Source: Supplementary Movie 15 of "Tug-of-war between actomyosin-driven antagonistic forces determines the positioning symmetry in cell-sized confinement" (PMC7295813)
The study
The authors enclose metaphase Xenopus egg extract in water-in-oil droplets, a cell-free model of cytoplasm, and study how actomyosin affects the position of a nucleus-like spherical body (the "cluster", accumulated cytoplasmic material including organelles) inside the droplet.

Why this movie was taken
It belongs to a set in which the bulk actin network is altered by adding actin-associated proteins. Here the actin crosslinker alpha-actinin is added (250 nM in the matching figure). The droplet is bounded by phospholipid (egg PC) and flattened between PDMS-coated glass; nocodazole removes microtubules. Left: fluorescence, shown in yellow, presumably TMR-LifeAct (labels F-actin). Right: bright field, apparently the same droplet. Printed clock in min:s, 0:00 to 3:00; 61 frames, so about 3 s apart. The event that defines 0:00, the chamber height and the scale-bar length are not given in the text available. The movie was identified from its caption number and file order.

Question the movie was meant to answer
With extra alpha-actinin, how do the F-actin signal and the cluster behave over time, and where is the cluster within the droplet?

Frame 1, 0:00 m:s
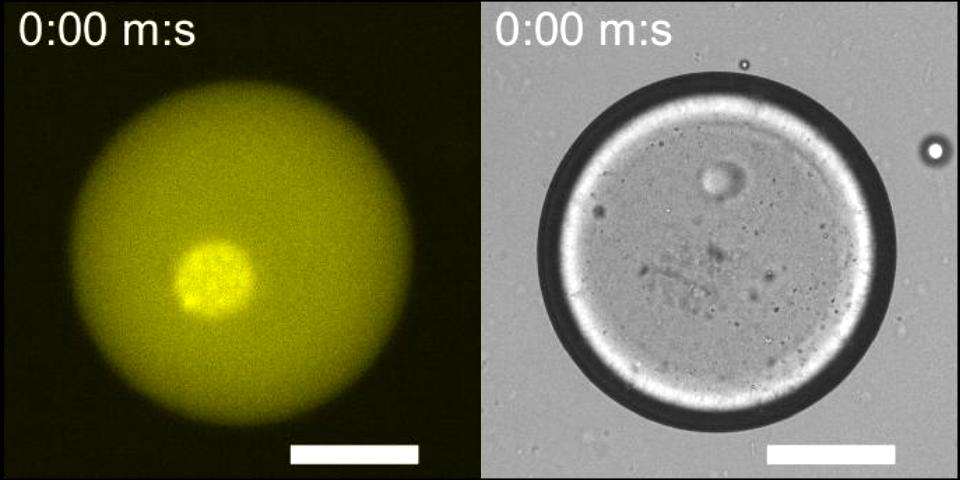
The droplet encloses metaphase cytoplasm from Xenopus eggs, with its own actin, myosin II, energy supply and organelles, inside a phospholipid boundary. In such extracts, actin assembles spontaneously and myosin II slides the filaments, so a sufficiently connected network contracts, carrying organelles and other material into a cluster while filaments turn over. With microtubules removed by nocodazole, positioning forces should come mainly from actomyosin: flows or contractile waves arriving from all sides could centre the cluster, whereas network linking it to one side of the boundary could pull it outward. Alpha-actinin crosslinks filaments, so adding it tests how network connectivity shifts this balance.

A compact cluster already exists, so contraction has probably been under way before 0:00. It is rich in LifeAct signal, nearly round, with a brighter patch on one margin, and spans roughly a quarter of the droplet's diameter. It lies off-centre by about a fifth of the droplet radius, well clear of the boundary. Faint granular material at the matching bright-field position fits trapped organelles; the smooth refractile sphere elsewhere has no LifeAct counterpart and is probably not part of the network, perhaps trapped oil or gas. LifeAct fills the remaining cytoplasm without resolved waves, bridges or a cortical rim; its fading toward the edge may simply reflect a thinner droplet there. One frame cannot show whether forces are balanced.

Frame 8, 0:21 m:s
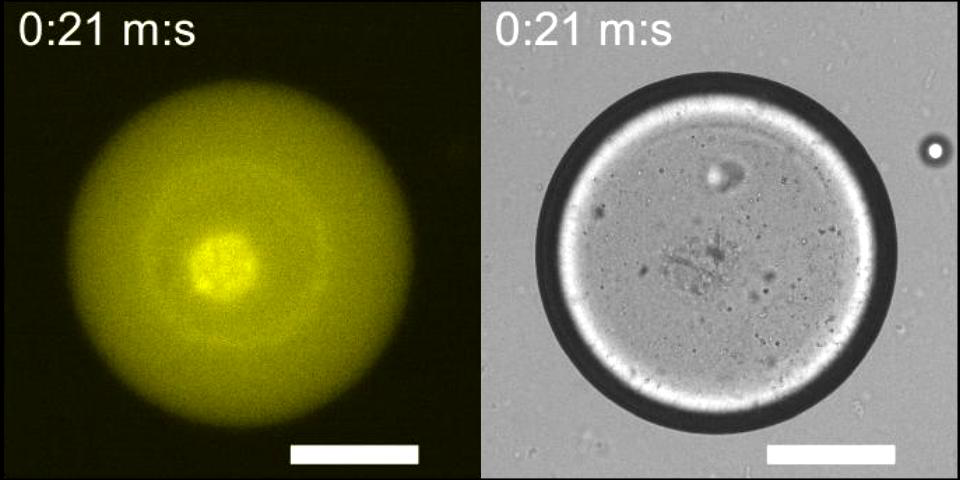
The actomyosin network now sends a contractile wave inward from the periphery, while the cluster compacts and moves toward the droplet's centre. LifeAct first resolves the wave as a very faint arc at 0:18, at roughly two-thirds of the droplet radius. By 0:21 it is a closed ring at just over half, so it moves inward quickly. The ring is nearly concentric with the droplet, not the off-centre cluster, which suggests that the boundary sets its geometry. Myosin II is probably gathering a shell of crosslinked filaments, though a travelling zone of assembly could look similar.

The cluster shrinks by about 10–15% in diameter, its offset falls from about a fifth to an eighth of the radius, and nearby bright-field granules draw together. Most of this shift occurs between 0:12 and 0:18, before the ring is near the cluster. The connected network ahead of the ring, or the inward fluid flow, may therefore already be transmitting force. The network is denser on the ring but has no visible bridge to the boundary, so centring currently wins.

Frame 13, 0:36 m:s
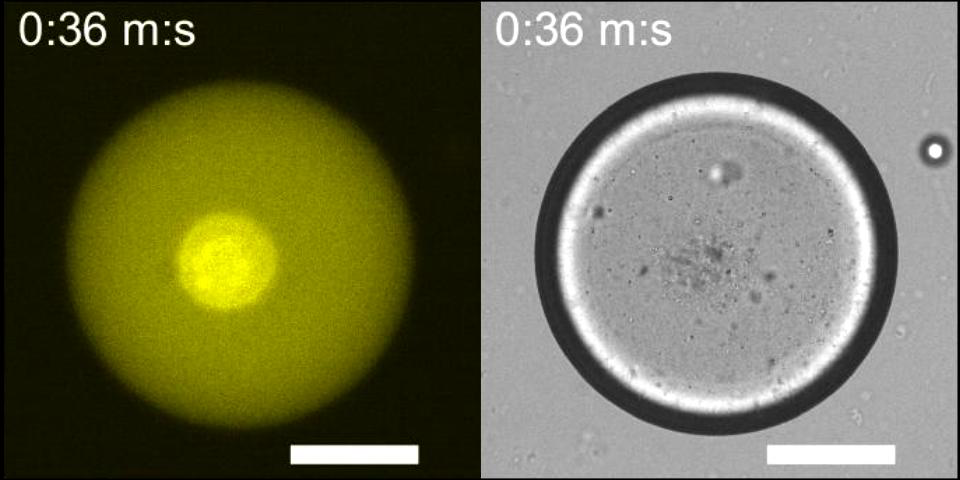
The contractile wave now reaches the cluster and merges with it, delivering a fresh shell of actin network. The LifeAct ring tightens from just over half the droplet radius to about 0.3, with most of the travel before 0:30. Its strengthening signal, along with that of the network inside it, favours crosslinked filaments being pulled together by myosin II over a travelling assembly front alone. The slowing probably reflects both a smaller region left to contract and growing resistance from the dense network and cluster.

The original core, identifiable by its bright marginal patch, barely moves. Instead, the shell's centre drifts toward the core, so the gap closes unevenly and the combined body lies about a tenth of the radius off-centre. The ring's arrival therefore adds little direct push on the core. Fine bright-field granules become more concentrated around the cluster, but several larger ones hardly move as the ring passes, so they are probably uncoupled from the network or held at another depth.

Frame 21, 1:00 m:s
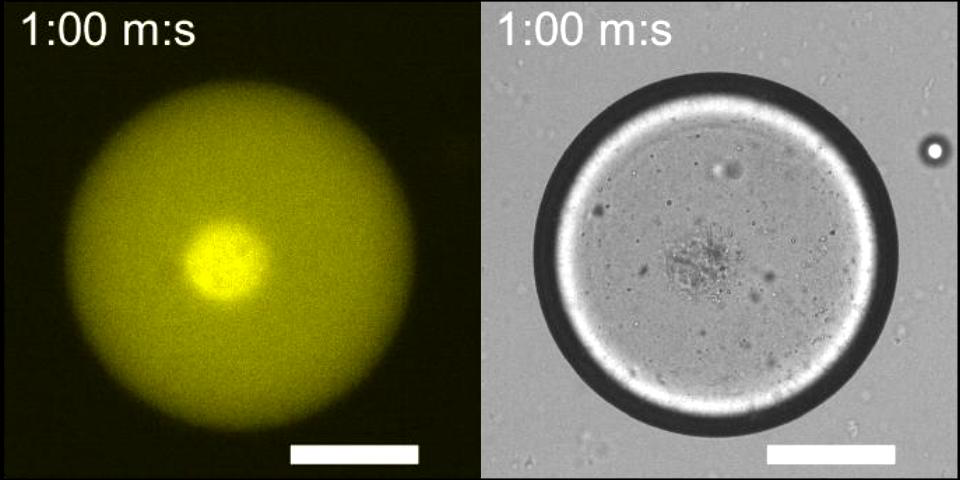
The cluster absorbs the shell delivered by the wave, and the merged network compacts in place. Its LifeAct-rich body shrinks by roughly 17% in diameter, mostly before about 0:50 and then more slowly, as expected if myosin II works against an increasingly dense, crosslinked network that must also squeeze out fluid. The core and shell blend into one bright, fairly even body, while bright-field granules pack into a tighter, darker patch, so organelles are being concentrated along with actin.

The compacted cluster is again about a quarter of the droplet's diameter, as at 0:00, but clearly brighter in LifeAct, so it keeps part of the actin it took in. Filament disassembly may remove the rest, although compaction alone could restore the size. Its margin softens by 1:00, perhaps from turnover there.

Its centre hardly moves, staying about a tenth of the radius off-centre, so contraction is nearly balanced on all sides. LifeAct shows no clear new ring or bridge to the boundary. Signal in the outer cytoplasm, which fell as the ring passed, has crept back up, which fits an outer network rebuilding while centring pauses.

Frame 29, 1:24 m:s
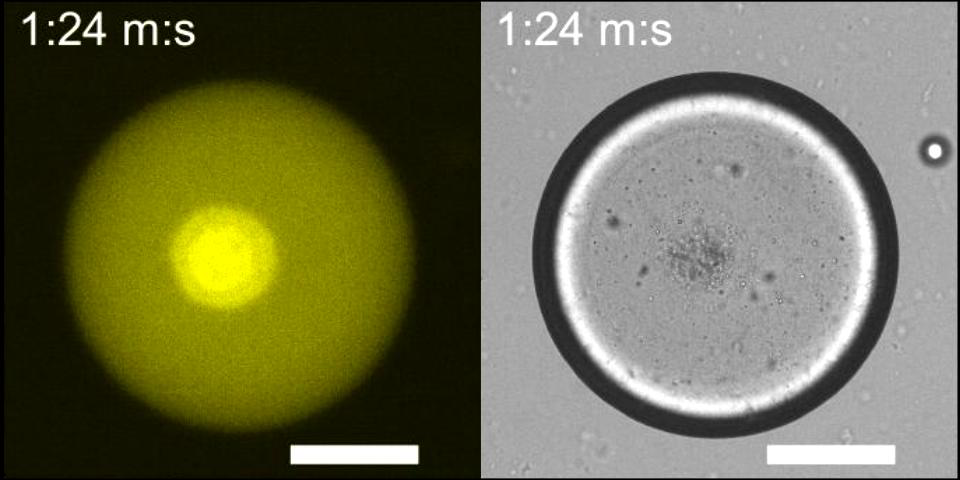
The actomyosin network launches a second contractile wave, so contraction here is pulsatile. LifeAct shows the ring faintly by 1:06, at about 0.55 of the droplet radius. It tightens to roughly 0.3 by 1:24, brightening and slowing as it closes around the cluster. It crosses half the radius about 46 s after the first wave did, probably the time the outer cytoplasm needs to reassemble and crosslink enough actin for myosin II to contract it.

The core responds in two phases. Between 0:57 and 1:09, while the wave is still in the outer cytoplasm, the core steps inward, from about 0.10 to 0.075 of the radius off-centre, in LifeAct and bright field alike. As in the first wave, force probably reaches it through network or fluid ahead of the visible ring. As the shell then closes, the core narrows by about 10% and recoils to just under a tenth, for reasons the movie does not show. The wave therefore feeds and compacts the cluster with little net centring. The ring starts nearly concentric with the droplet, but its centre drifts toward the core, as if linked to it.

One large peripheral granule creeps inward outside the ring, suggesting flow or network drawn in behind the wave; other large granules hardly move.

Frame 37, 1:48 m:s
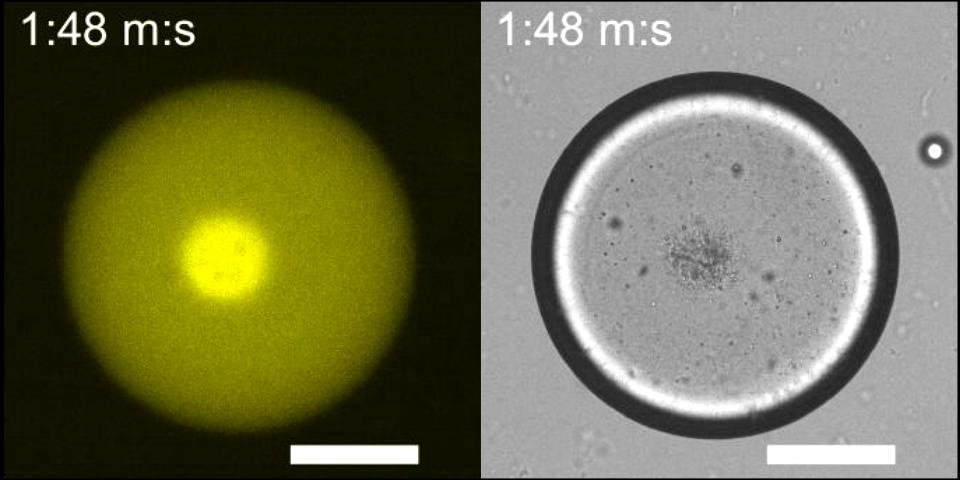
The cluster takes in the second shell and contracts in place, completing a cycle much like the first. The LifeAct-rich body shrinks by nearly a fifth in diameter, fastest before about 1:36, while the boundary between core and shell disappears and fine bright-field granules pack closer together. The display is near saturation, so LifeAct cannot show how much denser the core becomes.

The cluster is still about a quarter of the droplet's diameter, but slightly wider than at 1:00 and brighter around the core, so it is gaining actin from cycle to cycle. Filament disassembly probably limits this growth and returns subunits for the outer network to reuse, since the outer LifeAct signal barely declines, but it does not fully offset the input here. The margin softens again by 1:48, fitting turnover there. Small LifeAct-poor spots persist inside from about 1:39, probably organelles or inclusions excluding actin.

The cluster holds at just under a tenth of the radius off-centre until about 1:42, then begins to slip inward again, to 0.08–0.09 by 1:48. No new ring or bridge to the boundary is visible yet, so forces are nearly balanced through most of the interval and start to change at its end.

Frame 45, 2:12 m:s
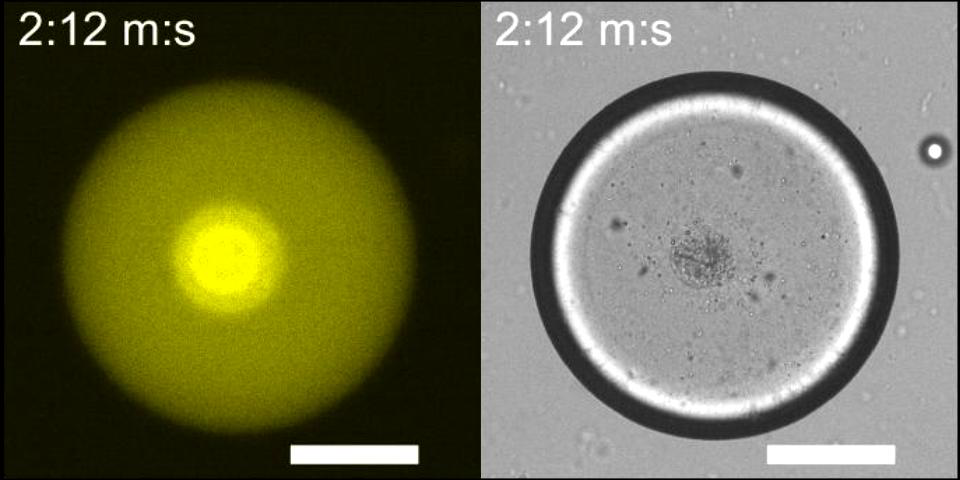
The actomyosin network fires a third contractile wave, so the droplet behaves as a fairly regular mechanical oscillator, though not an exact one. LifeAct shows the ring faintly at 1:54, at just over half the droplet radius, and it slows and brightens as it tightens to just over 0.3 by 2:12. The ring crosses half to 0.4 of the radius about 48–49 s after the second wave, slightly longer than the previous interval, and it is fainter and slower in the outer cytoplasm. The outer network may be rebuilding less completely, or contracting less strongly, but two intervals cannot settle this.

The core again steps inward while the ring is still far from it, from just under 0.09 of the radius off-centre at 1:48 to about 0.06 by 2:00, then recoils only to about 0.07 as the shell closes. This time the wave leaves net centring. The core narrows by 10–15% before the shell joins it, again suggesting that it contracts internally or feels force through the network ahead, while the ring's centre drifts toward it.

One small peripheral granule moves inward chiefly between 1:51 and 2:00, then nearly stalls as the ring continues. Contraction or flow probably carries it before it loses its link to the shell. Large granules stay put, while finer ones gather around the cluster.

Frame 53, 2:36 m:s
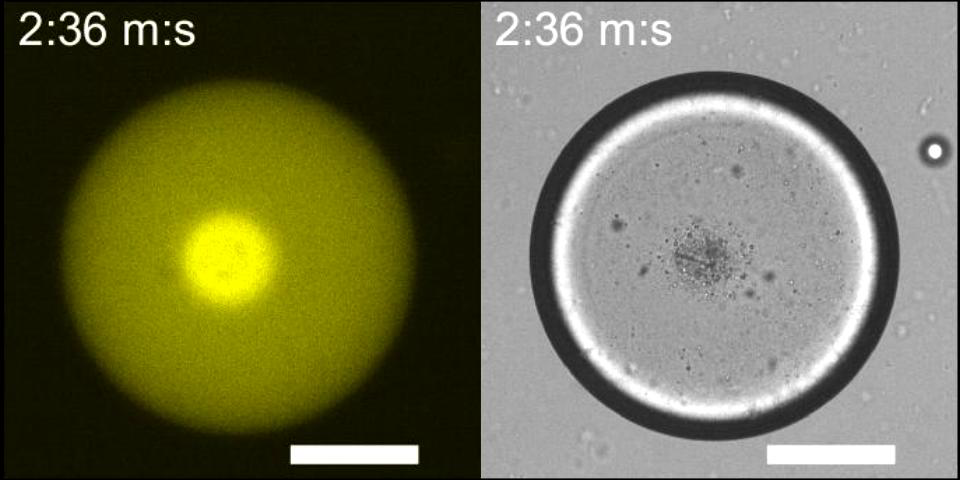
The cluster absorbs the third shell and contracts in place, so the network completes another round of delivery and compaction. The merged LifeAct-rich body narrows by about 15% in diameter, mostly before 2:24–2:27, when the core–shell boundary also disappears. It then changes little, as expected if myosin II meets rising resistance from the dense, crosslinked network. The cluster is now just over a quarter of the droplet's diameter, about 6% wider than at 1:48 and about 14% wider than at 1:00, with more LifeAct in total. Disassembly probably continues, since the outer network keeps its supply, but it does not keep pace with input: the cluster is growing by accumulation.

Organelles are not spread evenly through this body: bright-field granules form a dense core surrounded by a looser halo within the newly added network. This suggests that each shell carries fine granules to the core's margin, while large granules farther out remain uncoupled.

The cluster keeps the position the last wave left, about 0.07 of the radius off-centre, with no new ring or bridge to the boundary. Between waves contraction is nearly symmetric and barely moves it; a slight inward shift begins only by 2:36.

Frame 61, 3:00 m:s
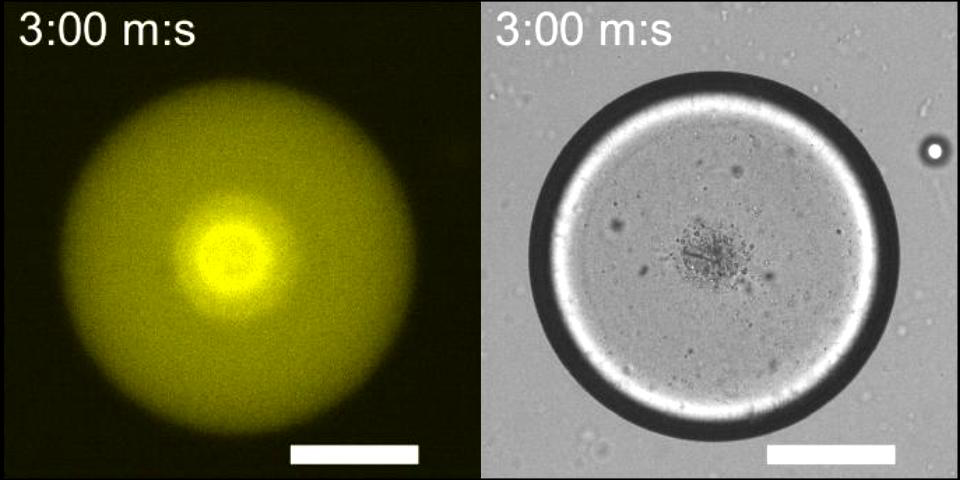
The actomyosin network fires a fourth wave, and the cluster again centres before the shell reaches it, in the largest step since the first wave. Between 2:36 and 2:45 the core moves inward by about 0.05 of the droplet radius, in LifeAct and bright field alike, to almost the exact centre. LifeAct barely hints at a ring by then; the ring is clear at 2:51 at about 0.4 of the radius and tightens to roughly 0.35 by 3:00. As in the earlier waves, the push therefore probably comes through network or fluid ahead of the visible shell. The core then drifts back slightly, ending within about 0.03 of the radius, a smaller recoil than the step.

The shell is fainter and more diffuse than before. It crosses 0.4–0.5 of the radius about 50 s after the third wave, and at 3:00 it is less tightly closed than its counterpart at 2:12, so the cycle is lengthening slightly. The core narrows by about 15%. With added alpha-actinin, then, the network still contracts periodically and from all sides, and no bridge to the boundary appears, so the cluster stays central.

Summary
Actin assembles through the cytoplasm, alpha-actinin and other crosslinkers connect it, and myosin II probably contracts it. At 0:00 a compact, LifeAct-rich cluster lies about a fifth of the droplet radius off-centre. A contractile wave appears at 0:18, closes into a ring by 0:21 and joins the cluster around 0:36. The cluster absorbs this shell and compacts by 1:00. Later waves close around it at about 1:24, 2:12 and 3:00, with absorption between them (1:48, 2:36). The outer network probably rebuilds between waves using subunits released by disassembly, but the cluster also accumulates actin: after compaction it is brighter each time, and its width rises from 0.23 of the droplet's diameter at 1:00 to 0.27 at 2:36. Fine granules gather into a denser core, whereas large ones mostly stay put. The cluster centres by steps with partial recoil: each wave first moves it inward while the ring is still distant, then it slips back as the shell closes. Its offset is about 0.10 of the radius after the first two waves, 0.07 after the third and under 0.03 at 3:00.

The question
With added alpha-actinin, F-actin contracts in repeated, nearly concentric waves, and the cluster moves from off-centre to the middle, where it lies at the end. The movie answers the descriptive question clearly for this droplet over three minutes. Comparing 0:00 with 3:00 shows the position change; 0:36, 1:24, 2:12 and 3:00 show successive shells around the cluster. No bridge to the boundary is visible in LifeAct, although a thin or dim one could be missed. The effect of alpha-actinin is not answered: the study's control (Supplementary Movie 1) also shows concentric waves and a central cluster, but it is a different droplet followed from cluster formation and not matched here, this is a single example, and myosin activity and force are not measured.

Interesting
First, all four centring steps (about 0:09–0:21, 0:57–1:09, 1:45–1:57 and 2:33–2:45) begin before the visible shell nears the cluster, as the wave starts at the periphery. Force may travel through dim network or fluid; in similar droplets, friction between contracting network and cytosol centres an aggregate without boundary contact (PMC7173961). Confidence in the timing is high, in the cause low. The droplet's outline widens by about 3%, but smoothly, so spreading does not explain abrupt steps. Tracer beads, local actin severing and myosin inhibition could separate the causes.

Second, the clock is slowing slightly. Successive waves cross the same radius about 46, 48–49 and 50 s apart, and later rings are fainter and slower. Confidence is moderate, because there are only three intervals sampled every 3 s. Growing storage of actin in the cluster could starve the outer network, but energy use or droplet ageing could too. Longer recordings with varied ATP, alpha-actinin or cofilin would test it.

Third, fine granules accumulate while most large ones remain outside. Size-dependent trapping could sort organelles, but large granules may sit at another depth. Confidence is moderate for the pattern, low for the cause. Calibrated beads and organelle dyes imaged in three dimensions would help.

